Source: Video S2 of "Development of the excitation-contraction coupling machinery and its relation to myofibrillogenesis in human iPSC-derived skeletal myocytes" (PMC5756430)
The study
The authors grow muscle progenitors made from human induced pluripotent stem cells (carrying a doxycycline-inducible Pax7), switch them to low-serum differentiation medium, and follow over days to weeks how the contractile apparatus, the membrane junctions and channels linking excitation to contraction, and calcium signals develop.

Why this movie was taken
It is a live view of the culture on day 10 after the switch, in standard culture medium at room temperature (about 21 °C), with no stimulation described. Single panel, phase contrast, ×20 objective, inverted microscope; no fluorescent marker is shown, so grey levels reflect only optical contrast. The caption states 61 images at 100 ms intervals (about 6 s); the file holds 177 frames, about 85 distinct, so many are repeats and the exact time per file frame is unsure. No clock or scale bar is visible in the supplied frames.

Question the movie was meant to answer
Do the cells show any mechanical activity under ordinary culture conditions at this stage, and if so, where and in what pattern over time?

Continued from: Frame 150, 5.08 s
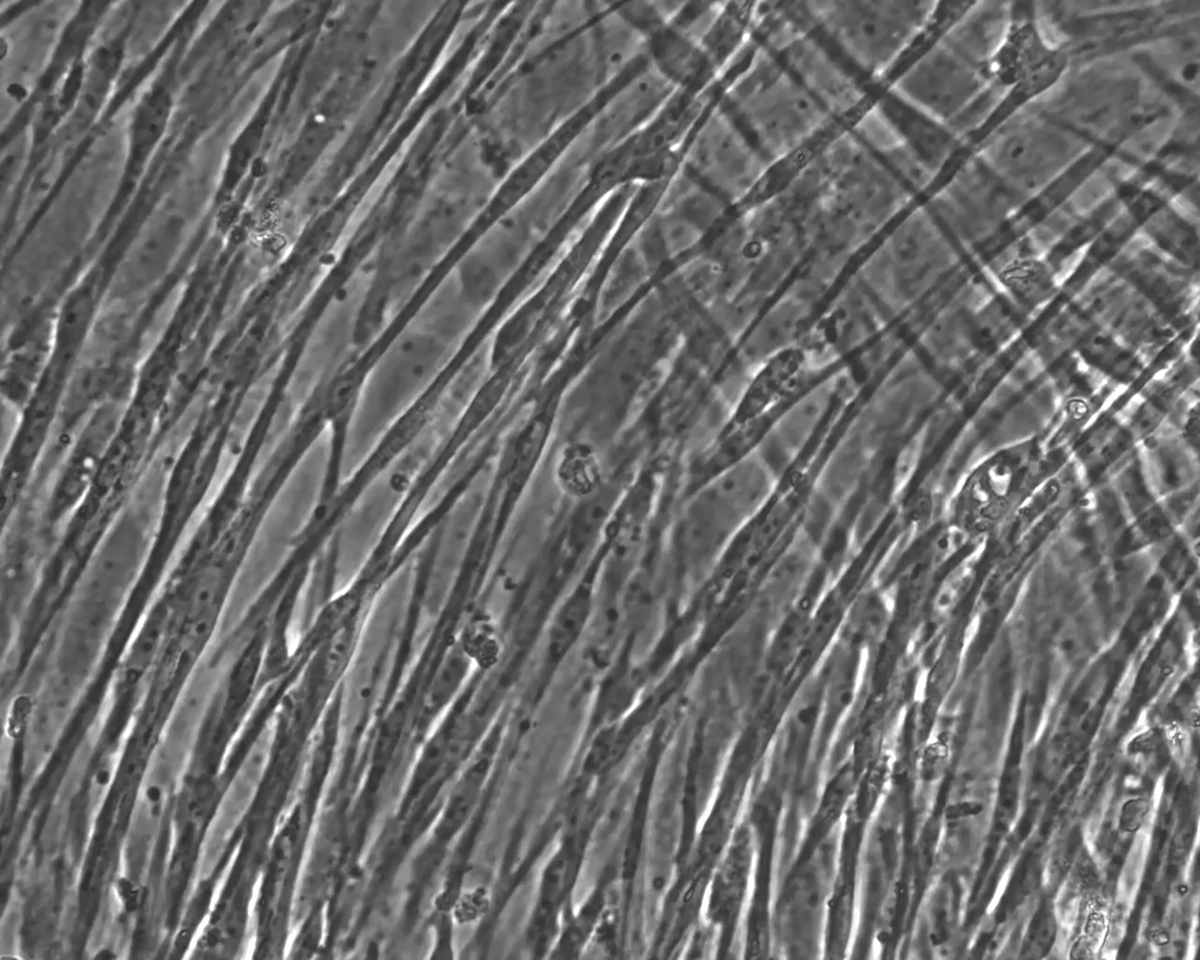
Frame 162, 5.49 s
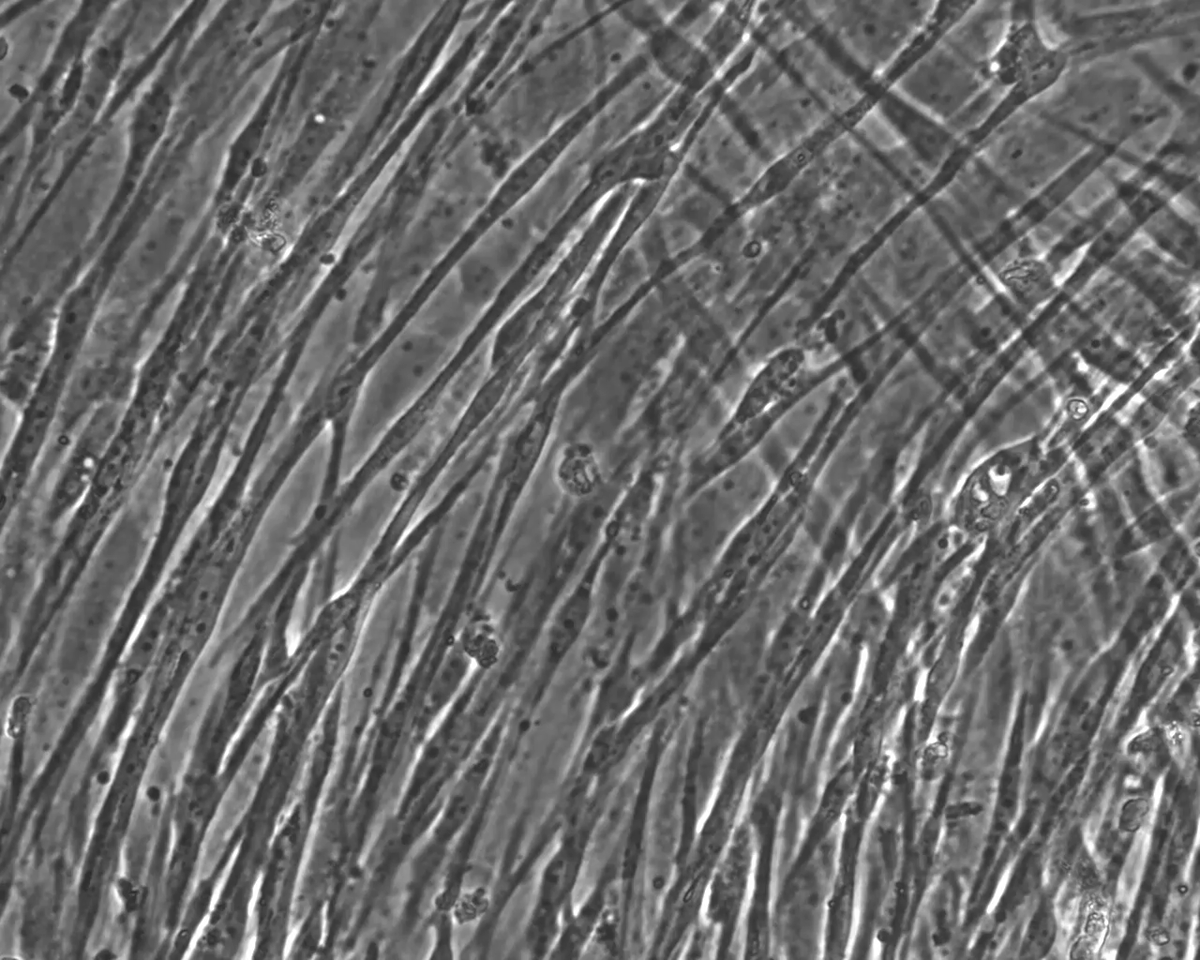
The myotubes are still resting, and neither the far-side bundle that led the last contraction nor the dense cells have started a third pull. The myotube end beside the vacuolated group, the vacuoles and the debris on the dense cells keep their positions. Far-side myotubes keep their branch points, outlines and attached granules in place, so no new contracting group appears there either.

About 2.45 s has now passed since the second pull began, roughly two images longer than the first interval of about 2.25 s. A strictly regular pacemaker would already have fired, so any rhythm here is looser than that. Calcium has probably stayed below the level for visible shortening. The membrane could be drifting toward threshold, or the sarcoplasmic reticulum could be refilling toward spontaneous release, but phase contrast shows neither.

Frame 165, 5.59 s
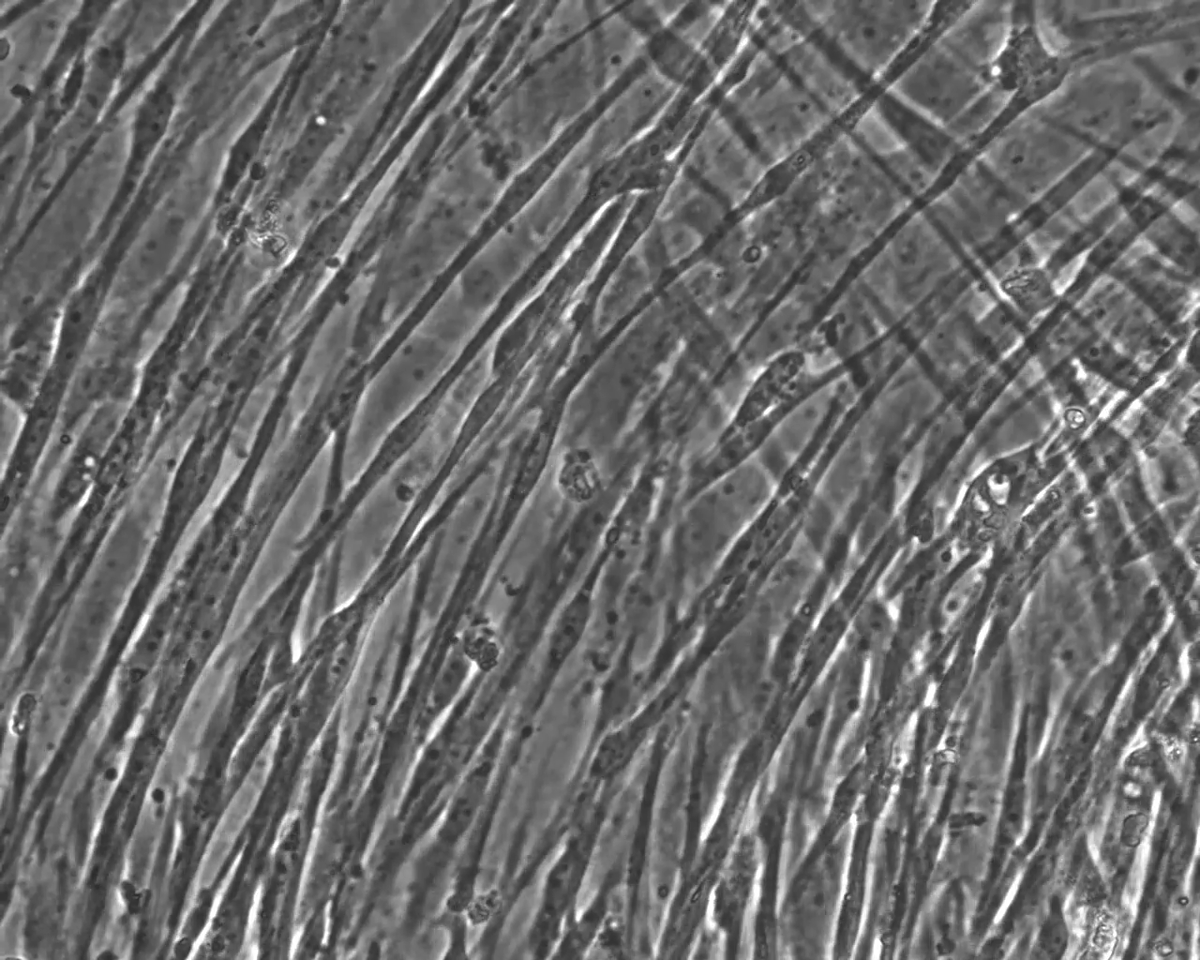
The same regions contract a third time, somewhat later than strict regularity predicted. By 5.59 s the far-side bundle has moved about as far as in the previous twitch, whereas the dense cells have made only about two-thirds of theirs, so the bundle again appears to be ahead. The myotube end beside the vacuolated group has been pulled away from the crossing layer, farther than the vacuoles, and debris on the dense cells and the lower middle myotubes moves with the sheet. The middle shifts less than either side and the outermost far edge very little, so a stage bump is unlikely.

The two intervals between onsets are about 2.25 and 2.55 s, each known only to about 0.1 s. Similar intervals favour a pacemaker-like process with some variability over purely random triggering, though two are few. Probably either the membrane depolarizes repeatedly to threshold, or sarcoplasmic reticulum refilling sets the delay before each spontaneous release; phase contrast cannot separate them. In other human stem-cell-derived myotubes, repetitive spontaneous action potentials have been recorded (PMC4672046). Recoil has not yet appeared.

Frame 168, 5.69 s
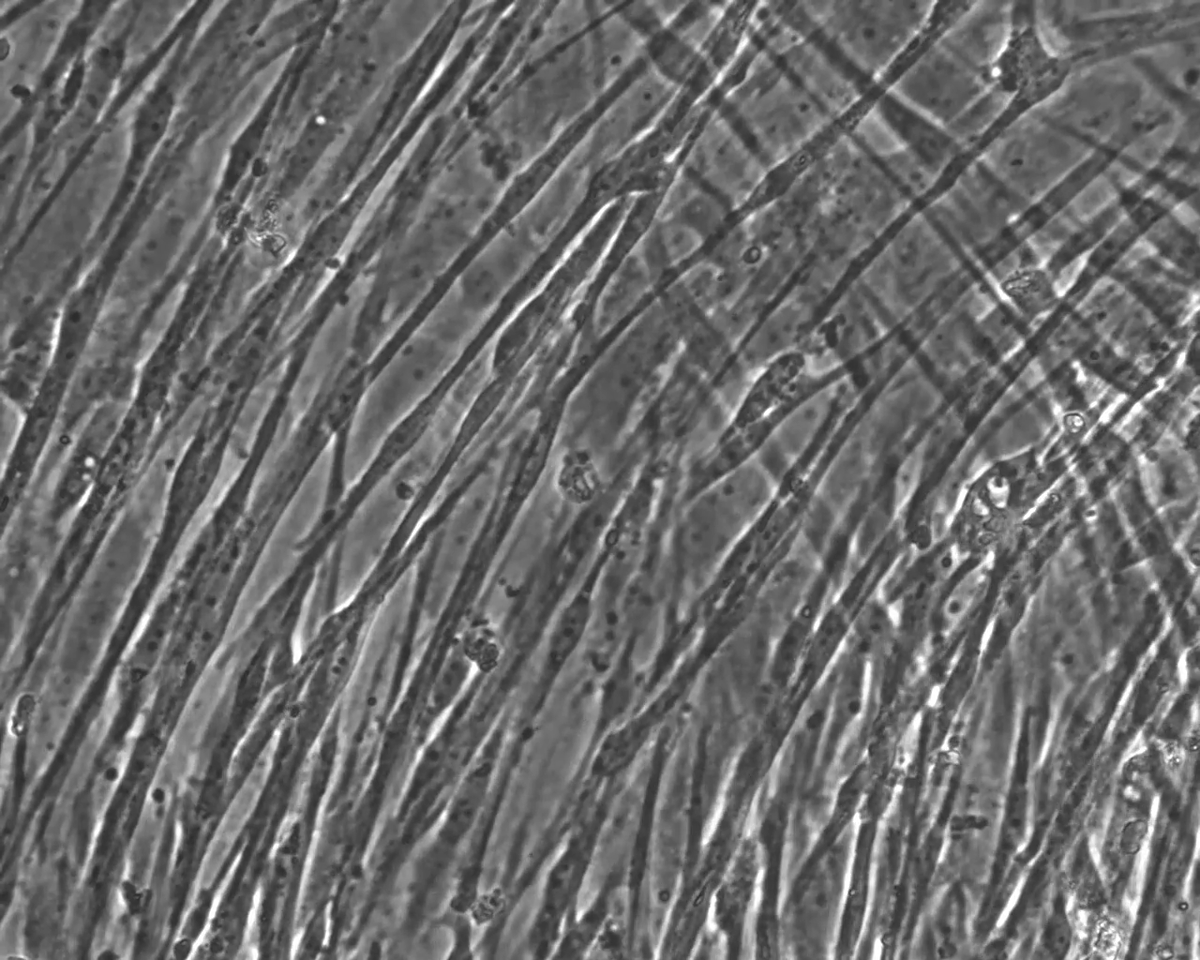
The third contraction is still building in the dense region. By 5.69 s the dense cells and the myotube end beside the vacuolated group have been drawn farther from the crossing layer and now reach nearly the same displacement as in the second twitch. The vacuoles follow, and the lower middle myotubes swing more toward the dense region. The far-side bundle, which had already moved almost fully, adds little, and the outermost edge stays nearly fixed. No recoil has begun.

The pull has taken two images, as in both earlier twitches, with the far-side cells ahead of the dense cells each time. That repeated order makes slightly staggered activation, or slower force development in the dense region, more likely than a stronger third activation. Calcium is probably still high enough for crossbridges to pull, though phase contrast cannot show it.

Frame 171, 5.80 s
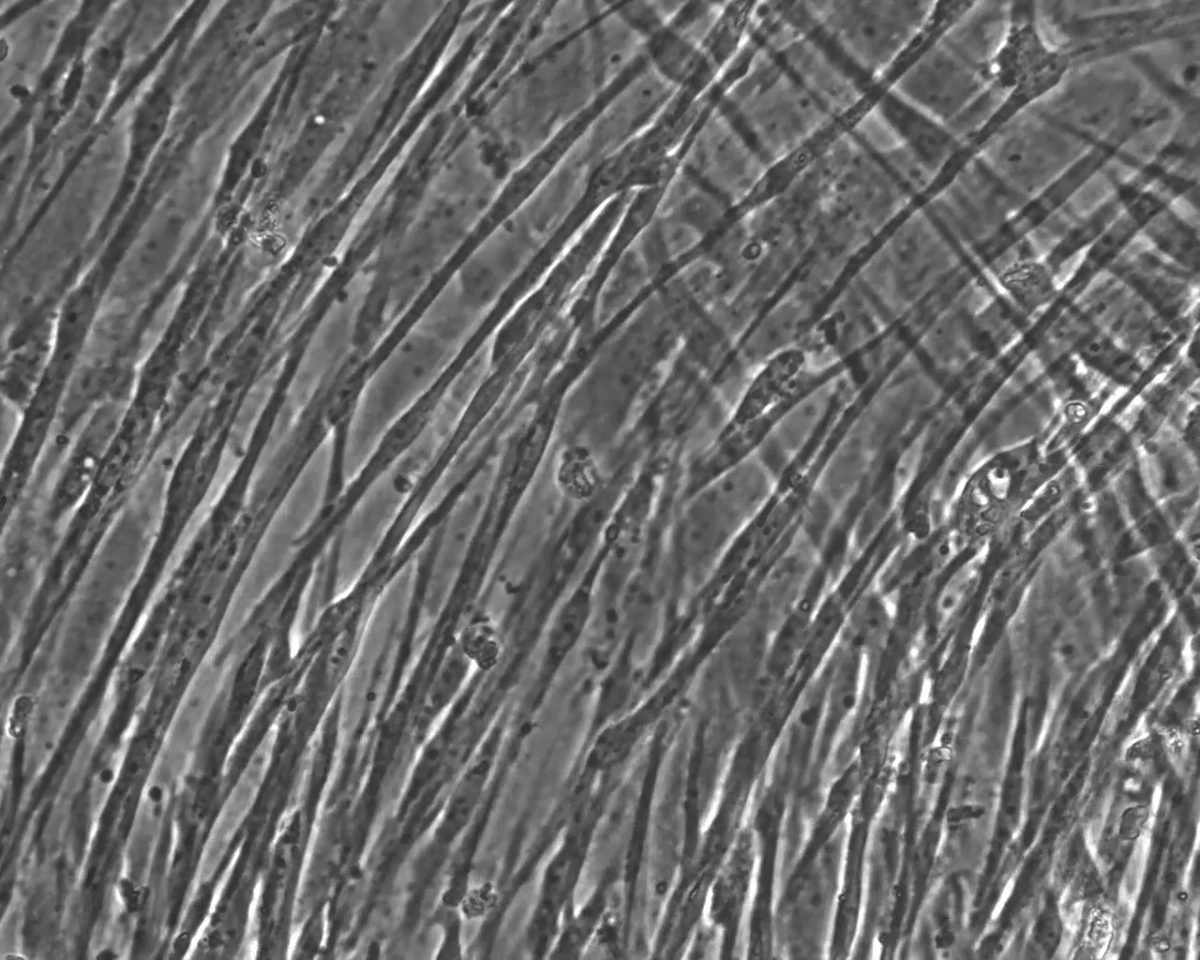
The third contraction gives way to relaxation, which completes the pull-and-recoil pattern of the first two. By 5.80 s the myotube end beside the vacuolated group has moved back toward the crossing layer, the vacuoles follow, and debris on the dense cells travels back the same way. The lower middle myotubes swing away from the dense region, and the far-side bundle recoils too, while the outermost edge barely shifts. About a third of the pull is left.

In all three twitches, recoil appears about 0.2 s after the first visible pull and about 0.1 s after the fullest one, so their duration is the same within the sampling. Probably calcium is again being cleared, crossbridges are detaching, and stretched neighbours are pulling the sheet back. Whether the smaller, slower tail follows this time is not yet visible.

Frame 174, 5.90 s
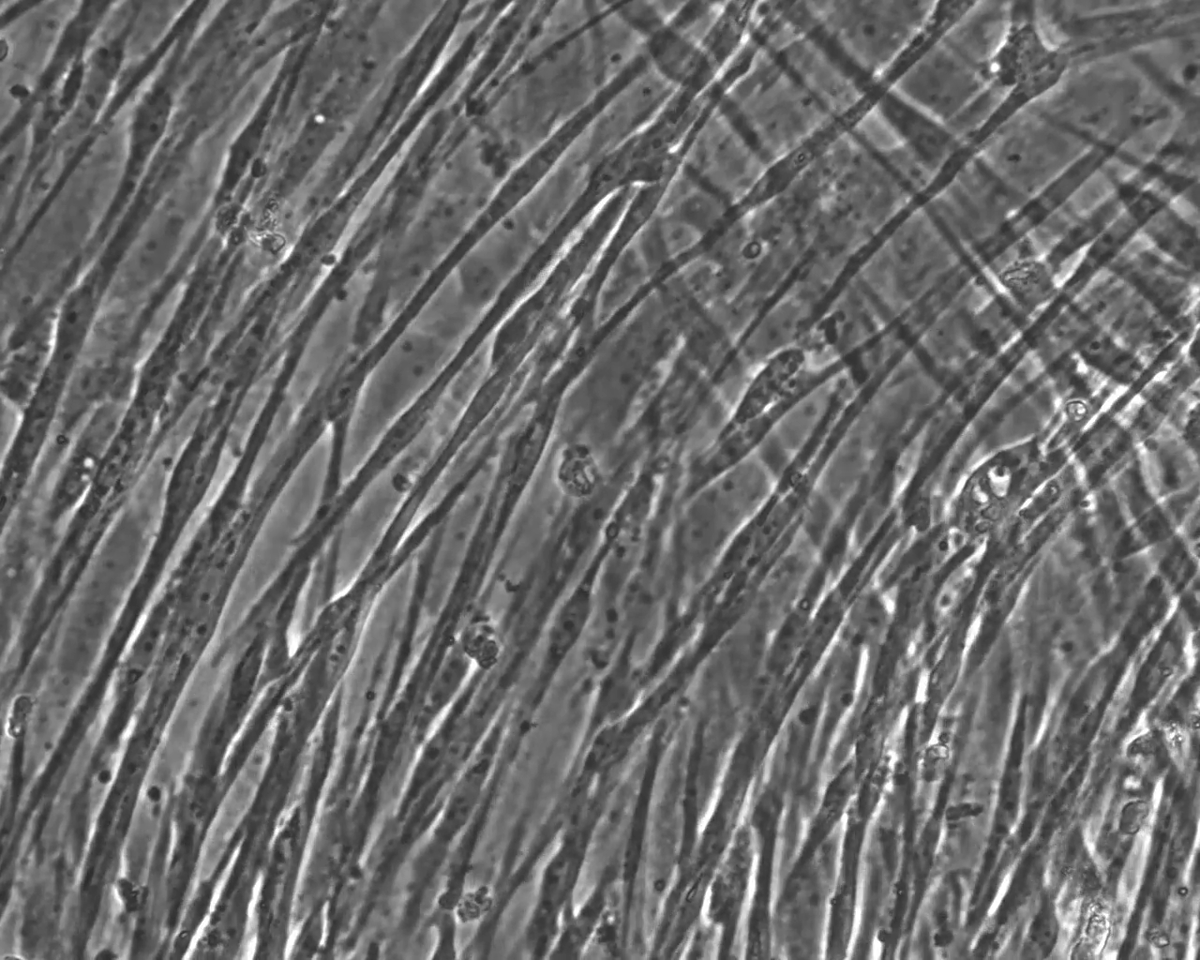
The third relaxation enters the same smaller, later phase as the first two. By 5.90 s the displacement has dropped from about a third of the full pull to about a tenth. The myotube end beside the vacuolated group slips farther toward the crossing layer, and the vacuoles, the debris on the dense cells and the far-side bundle slide back with it by less than in the first recoil. A granular body on the lower middle myotubes swings a bit farther away from the dense region, and the outermost edge stays put.

A large recoil followed by a smaller one in all three events makes the tail a consistent property of these coupled cells. Probably the last crossbridges are detaching as calcium falls, while elastic neighbours work against viscous drag; phase contrast cannot separate slow calcium clearance from this passive return. Full return to rest still needs a longer quiet stretch to confirm.

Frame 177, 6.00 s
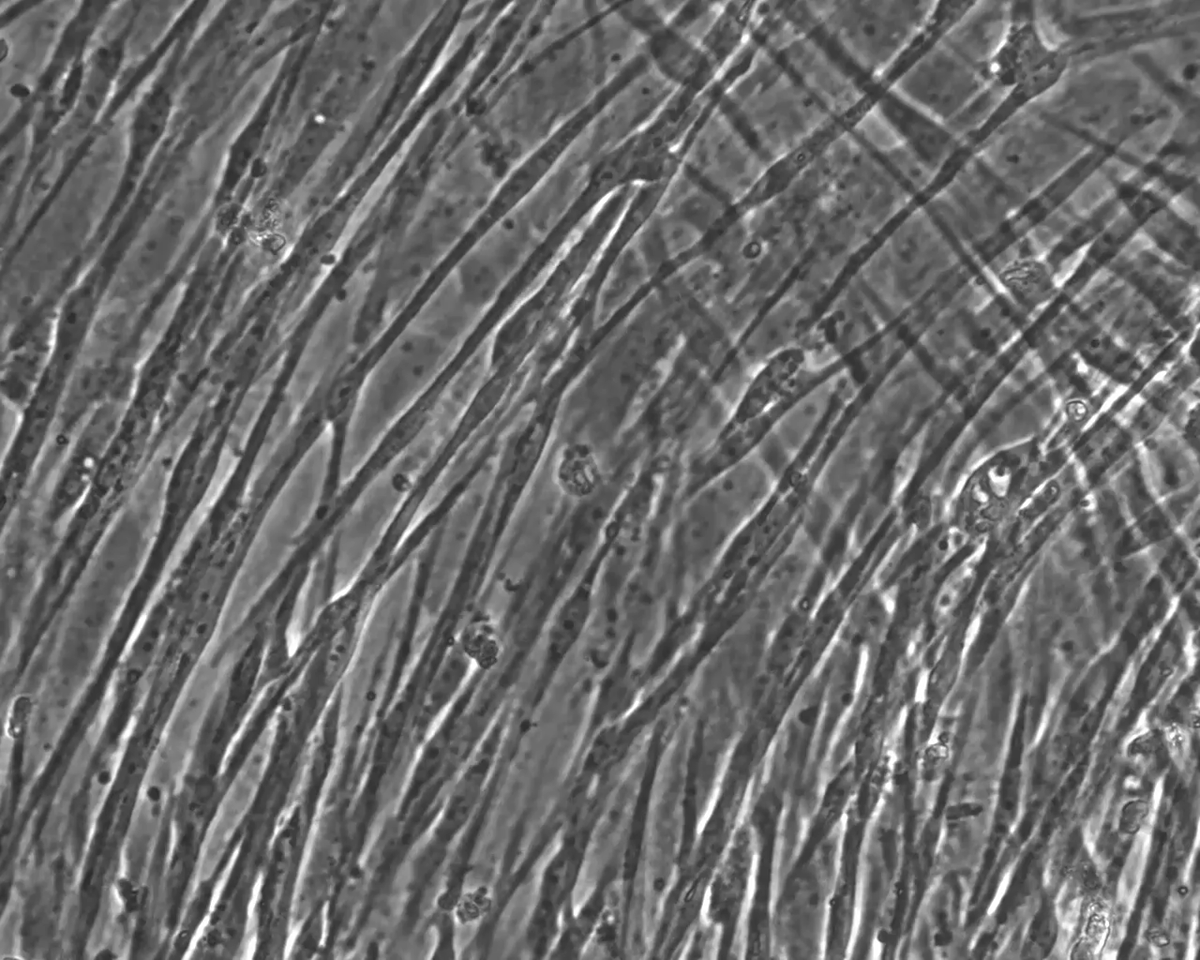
The fast part of the third twitch is over, and the myotubes are settling without starting another pull. The myotube end beside the vacuolated group, the vacuoles, the dense cells and the lower middle myotubes still creep slightly toward rest, with somewhat less than a tenth of the pull left, as at the same stage of the first two twitches. The large movements again lasted about 0.3 s. Calcium has probably fallen below the level for strong force, but the recording ends before full rest.

With no stimulus described, this day-10 culture has thus twitched and relaxed three times, with onsets about 2.25 and 2.55 s apart. A bundle of far-side myotubes and the dense region beside and below the vacuolated group both move strongly, the far-side bundle slightly ahead, while cells between and beyond them are probably dragged. Some myotubes evidently have a working contractile apparatus. Repeated membrane firing or cyclic sarcoplasmic reticulum release could pace them; calcium or voltage recordings would be needed to tell.

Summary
Human iPSC-derived myotubes at day 10 contain enough working contractile machinery to twitch without any described stimulus. In skeletal muscle, depolarization sensed by CaV1.1 opens RyR1, the released calcium lets myosin pull on actin, and SERCA then clears the calcium. Only the mechanical result is visible here. After an opening stretch with only a faint, slowing creep, much of the sheet was pulled away from the crossing layer three times, first visibly at 0.78, 3.03 and 5.59 s. Each pull peaked one image later (0.89, 3.14 and 5.69 s) and recoiled in the next (0.99, 3.24 and 5.80 s). The large movements lasted about 0.3 s each time. About a tenth of the pull then remained and faded over roughly a second, with the third tail cut off at 6.00 s. Two regions moved strongly: a bundle of branched far-side myotubes, and the dense cells beside and below the vacuolated group. The bundle was slightly ahead each time. The middle moved less and the outermost far edge least. Stretched neighbours and anchorage probably returned the cells toward rest as crossbridges detached.

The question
The movie clearly shows that these cells are mechanically active under ordinary culture conditions, and partly answers where and in what pattern. Displacement is largest in the dense region, about twice that of the far-side bundle, but at 3.03 s the bundle has moved while the dense cells are still at rest. The activity is therefore not confined to one region dragging the others. Uneven displacement and repeated recoil argue against stage movement. Onsets are about 2.25 and 2.55 s apart, which suggests a loose rhythm, but two intervals cannot prove it. The movie cannot identify every active cell, or tell whether action potentials or spontaneous calcium release trigger the twitches.

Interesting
First, the far-side bundle leads the dense region in all three twitches, by less than about 0.1 s. I am confident of the order in the second twitch, moderately in the others, and unsure of the cause. Cultured rat myotubes can be electrically interconnected and fire almost together (PMC5095645), but action potentials should cross this field much faster, so slower force development or separate triggers are possible. Voltage and calcium imaging at hundreds of frames per second, with a gap-junction blocker, would test this.

Second, the similar but unequal intervals suggest a variable pacemaker, either repeated membrane firing, as recorded in other human stem-cell-derived myotubes (PMC4672046), or cyclic store release. The faint creep at the start resembles the tail of an earlier contraction, so the activity probably began before recording. Minutes-long recordings with tetrodotoxin to block sodium channels or ryanodine to disrupt store release would help separate the sources.

Third, a fast recoil followed by a slow tail appears after all three twitches, perhaps from viscoelastic neighbours and matrix or from slow calcium clearance. I am confident of the pattern, not its cause. Imaging calcium and displacement together, with partial SERCA inhibition or at 37 °C, would show whether the tail follows calcium.

